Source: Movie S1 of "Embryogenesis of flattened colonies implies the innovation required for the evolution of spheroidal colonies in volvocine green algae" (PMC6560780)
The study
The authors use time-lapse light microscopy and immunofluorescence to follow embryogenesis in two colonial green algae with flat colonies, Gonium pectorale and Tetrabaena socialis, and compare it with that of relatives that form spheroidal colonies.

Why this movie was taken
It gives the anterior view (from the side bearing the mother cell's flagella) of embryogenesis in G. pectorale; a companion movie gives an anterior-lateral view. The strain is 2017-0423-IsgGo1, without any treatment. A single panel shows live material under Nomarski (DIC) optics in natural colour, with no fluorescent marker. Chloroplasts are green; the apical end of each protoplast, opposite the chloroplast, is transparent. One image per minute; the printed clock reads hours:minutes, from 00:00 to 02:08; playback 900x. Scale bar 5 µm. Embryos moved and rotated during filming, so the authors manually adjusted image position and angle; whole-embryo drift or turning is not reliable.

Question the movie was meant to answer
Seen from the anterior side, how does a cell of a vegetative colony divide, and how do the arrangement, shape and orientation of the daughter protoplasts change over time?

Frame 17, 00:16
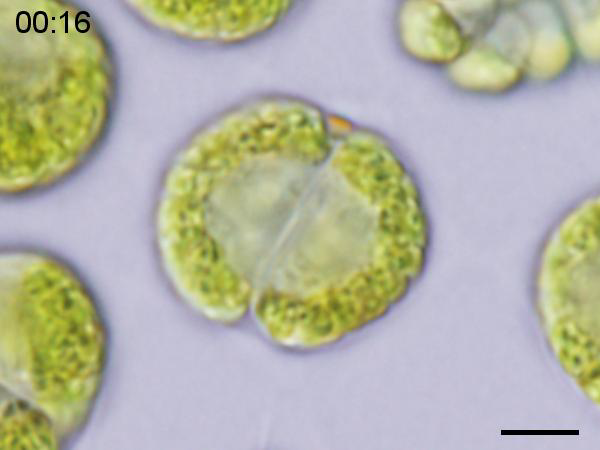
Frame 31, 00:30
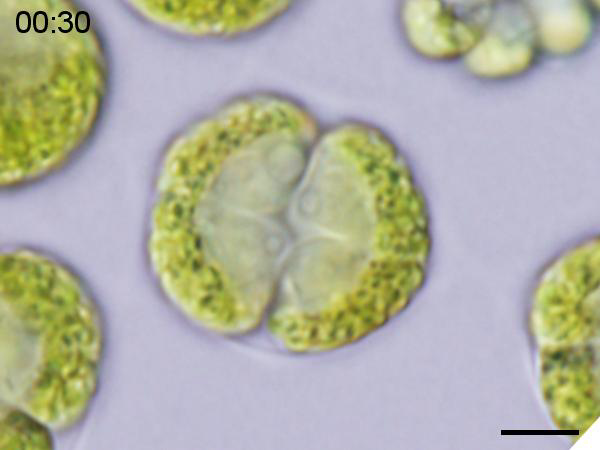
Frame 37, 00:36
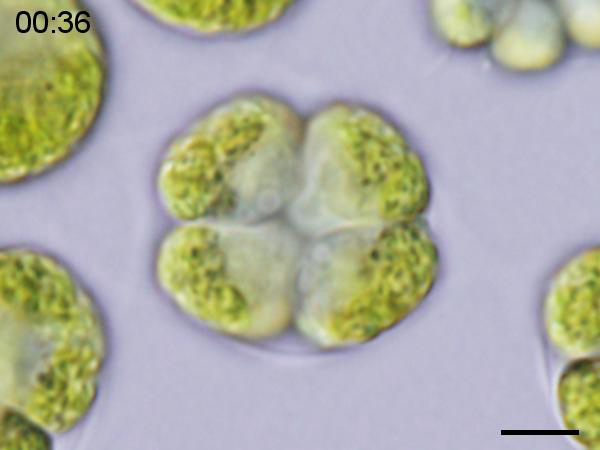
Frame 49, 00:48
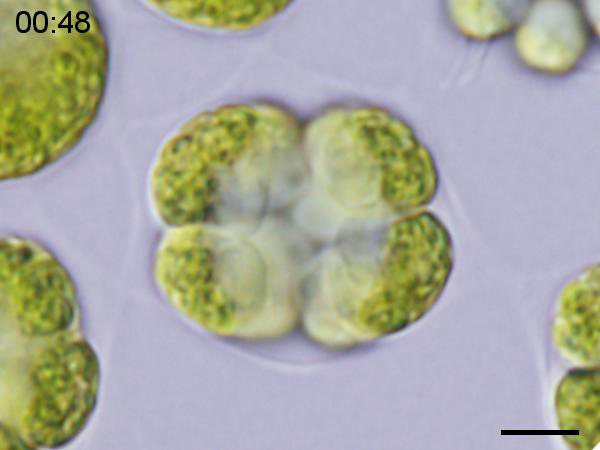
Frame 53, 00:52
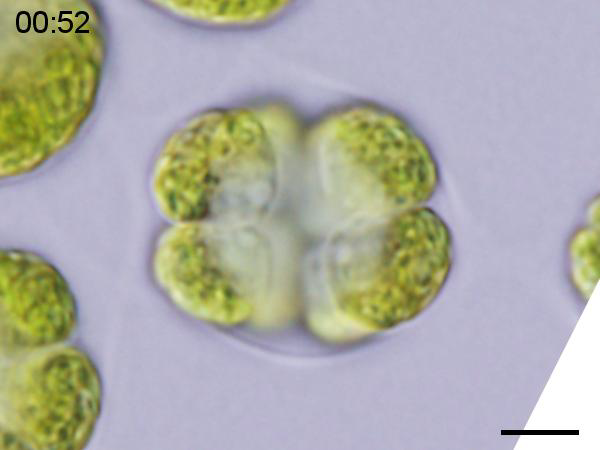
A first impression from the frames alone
One daughter alone carries a clear eyespot, on the flank that bore the mother's eyespot. Seen: the mother's pigment spot sits at one end of the first furrow, ends up at the tip of one first-division daughter and fades by about 00:29. A single spot reappears in one outer protoplast on that flank, faint from about 01:30 and clear from 01:45. The other fifteen show none in these planes. Known: in Chlamydomonas the eyespot is generally described as disassembled at division and formed anew in each daughter. Inference: Gonium may pass the old eyespot intact to one of sixteen daughters, marking one lineage. That would give a colony of initially unequal cells even though all cells are reproductive. The spot was not followed between about 00:30 and 01:30.

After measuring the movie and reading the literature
Gonium mother's eyespot may pass to one daughter
In two of two filmed Gonium embryos the mother's orange eyespot went to one of the first two daughters, and one cell of the finished sixteen-cell colony later carried a conspicuous spot, but the spot could not be followed through the middle divisions.

The key test is missing: nobody can follow the spot in these single-plane movies from about the 8-cell stage to the 16-cell stage, and no calls remain to try another method. What follows is inference across that gap.

A Gonium cell has one orange eyespot and divides four times into a sixteen-cell colony. In 2 of 2 filmed embryos the mother's spot passes wholly to one of the first two daughters, and in 2 of 2 the finished colony shows one cell with a conspicuous orange spot. In the main movie the spot dims from frame 28 to 43 while its cell edge seems to leave focus, returns faintly at frame 91 and sharpens when focus jumps at 105-107. Set by eye against the authors' lineage drawing, it starts in quadrant A' and ends in A'1. Eleven other peripheral cells show no comparable spot in the filmed planes; four central cells could not be judged.

The best support is one hatched colony. Its marked cell has two spots: one of 299 pixels, like the mother's 227-312, and one of 107 at the outer tip. An old eyespot plus a new one predicts this. That colony looks like the one in movie 2, so it is not a third embryo.

Several measurements speak against. Before hatching the spot is smaller than the mother's: 94-114 pixels against 294, and 102-156 against 312. The reddish haze that precedes it in movie 2 is no stronger than unrelated maxima; only its stable position is informative, and it lies about 35 pixels from the later spot, across a reorientation. The second patch in movie 2 appears in 2 of 8 sampled late frames. The marked cell's neighbours are arranged in mirror fashion in the two embryos, so one fixed lineage position is not shown.

I put retention of the old eyespot in one daughter at about 0.7, and dismantling with early renewal in one daughter at about 0.2. Seen: passage to one first daughter, and one marked cell at the end. Untested: continuity between them, mechanism, and any difference in behaviour. The claim covers two embryos of one strain; Tetrabaena gave no usable control.

The source paper pictures the spot in Fig S2 without comment; Figs S3 and S5 were checked by legend only. For Chlamydomonas, one opened paper says the eyespot always forms anew and another cites work in which every daughter inherits part. Passage to one of sixteen in Gonium was not found, but Harper 1912 and Mast 1916 could not be read. Deciding tests: z-stacks through cleavage, and eyespot counts per cell in many hatched colonies.

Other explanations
1. The old eyespot is dismantled and one daughter on that flank makes a new one earlier than the rest (about 0.2). For: the tracking gap, the smaller late spots, and a paper stating that the Chlamydomonas eyespot is not inherited. Against: fading goes with defocus in movie 1; haze precedes focus in movie 2; two spots in one hatched cell, the larger of mother size.
2. Other cells have equal eyespots outside the focal plane (about 0.07). For: four central cells could not be judged, and other cells of movie 3 carry red rim patches of up to 68 px, peak 45, at frames 98-140 and 71 px at frame 148, which may be young eyespots. Against: no other in-focus peripheral cell shows an equally large orange spot.
3. The spot is debris on the mother wall (about 0.02). It does protrude at frames 12-20, but it lies on a daughter by 24-28 and the large spot leaves with the hatched colony.
4. Colour fringe or compression (about 0.01). Single-pixel peaks do overlap with rims late in movie 1; area, hue and persistence in place argue against it.

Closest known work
Nearest opened: PMC3276157 (passages). It says the C. reinhardtii eyespot is not inherited from the mother but forms anew each cell cycle, citing Holmes and Dutcher 1989. Same organelle in a relative, opposite outcome.
PMC8537169 (passages): says Morel-Laurens and Bird 1984 concluded every C. reinhardtii daughter inherits a portion of the mother's stigma. Left as new: in Gonium, apparent passage of the spot to one of sixteen cells, rather than shared or renewed.
PMC7616084 (passages): draws one eyespot in each of sixteen G. pectorale cells; no inheritance in the passages read. It cites Harper 1912 and Mast 1916, which were not available.
PMC5103382 (word search, no match). PMC8547699 (passages, one eyespot per T. socialis cell).
Lead from memory, untested: older accounts of Volvocales describe the old stigma passing to one daughter.

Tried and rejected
Red-minus-green maxima alone do not separate the spot from rims late in movie 1, so patch area was added. Smoothed colour maps failed to track the spot through the 8-cell stage in both movies. T. socialis was rejected as a control: movie 5 gave no patches in any sampled frame and movie 4 scattered ones of up to 88 px, with no recognisable mother eyespot, so absence means nothing there. Movie 3 was rejected as an independent embryo (by eye). A fixed inheriting cell position was dropped because the recessed neighbour lies on opposite sides in movies 1 and 2.

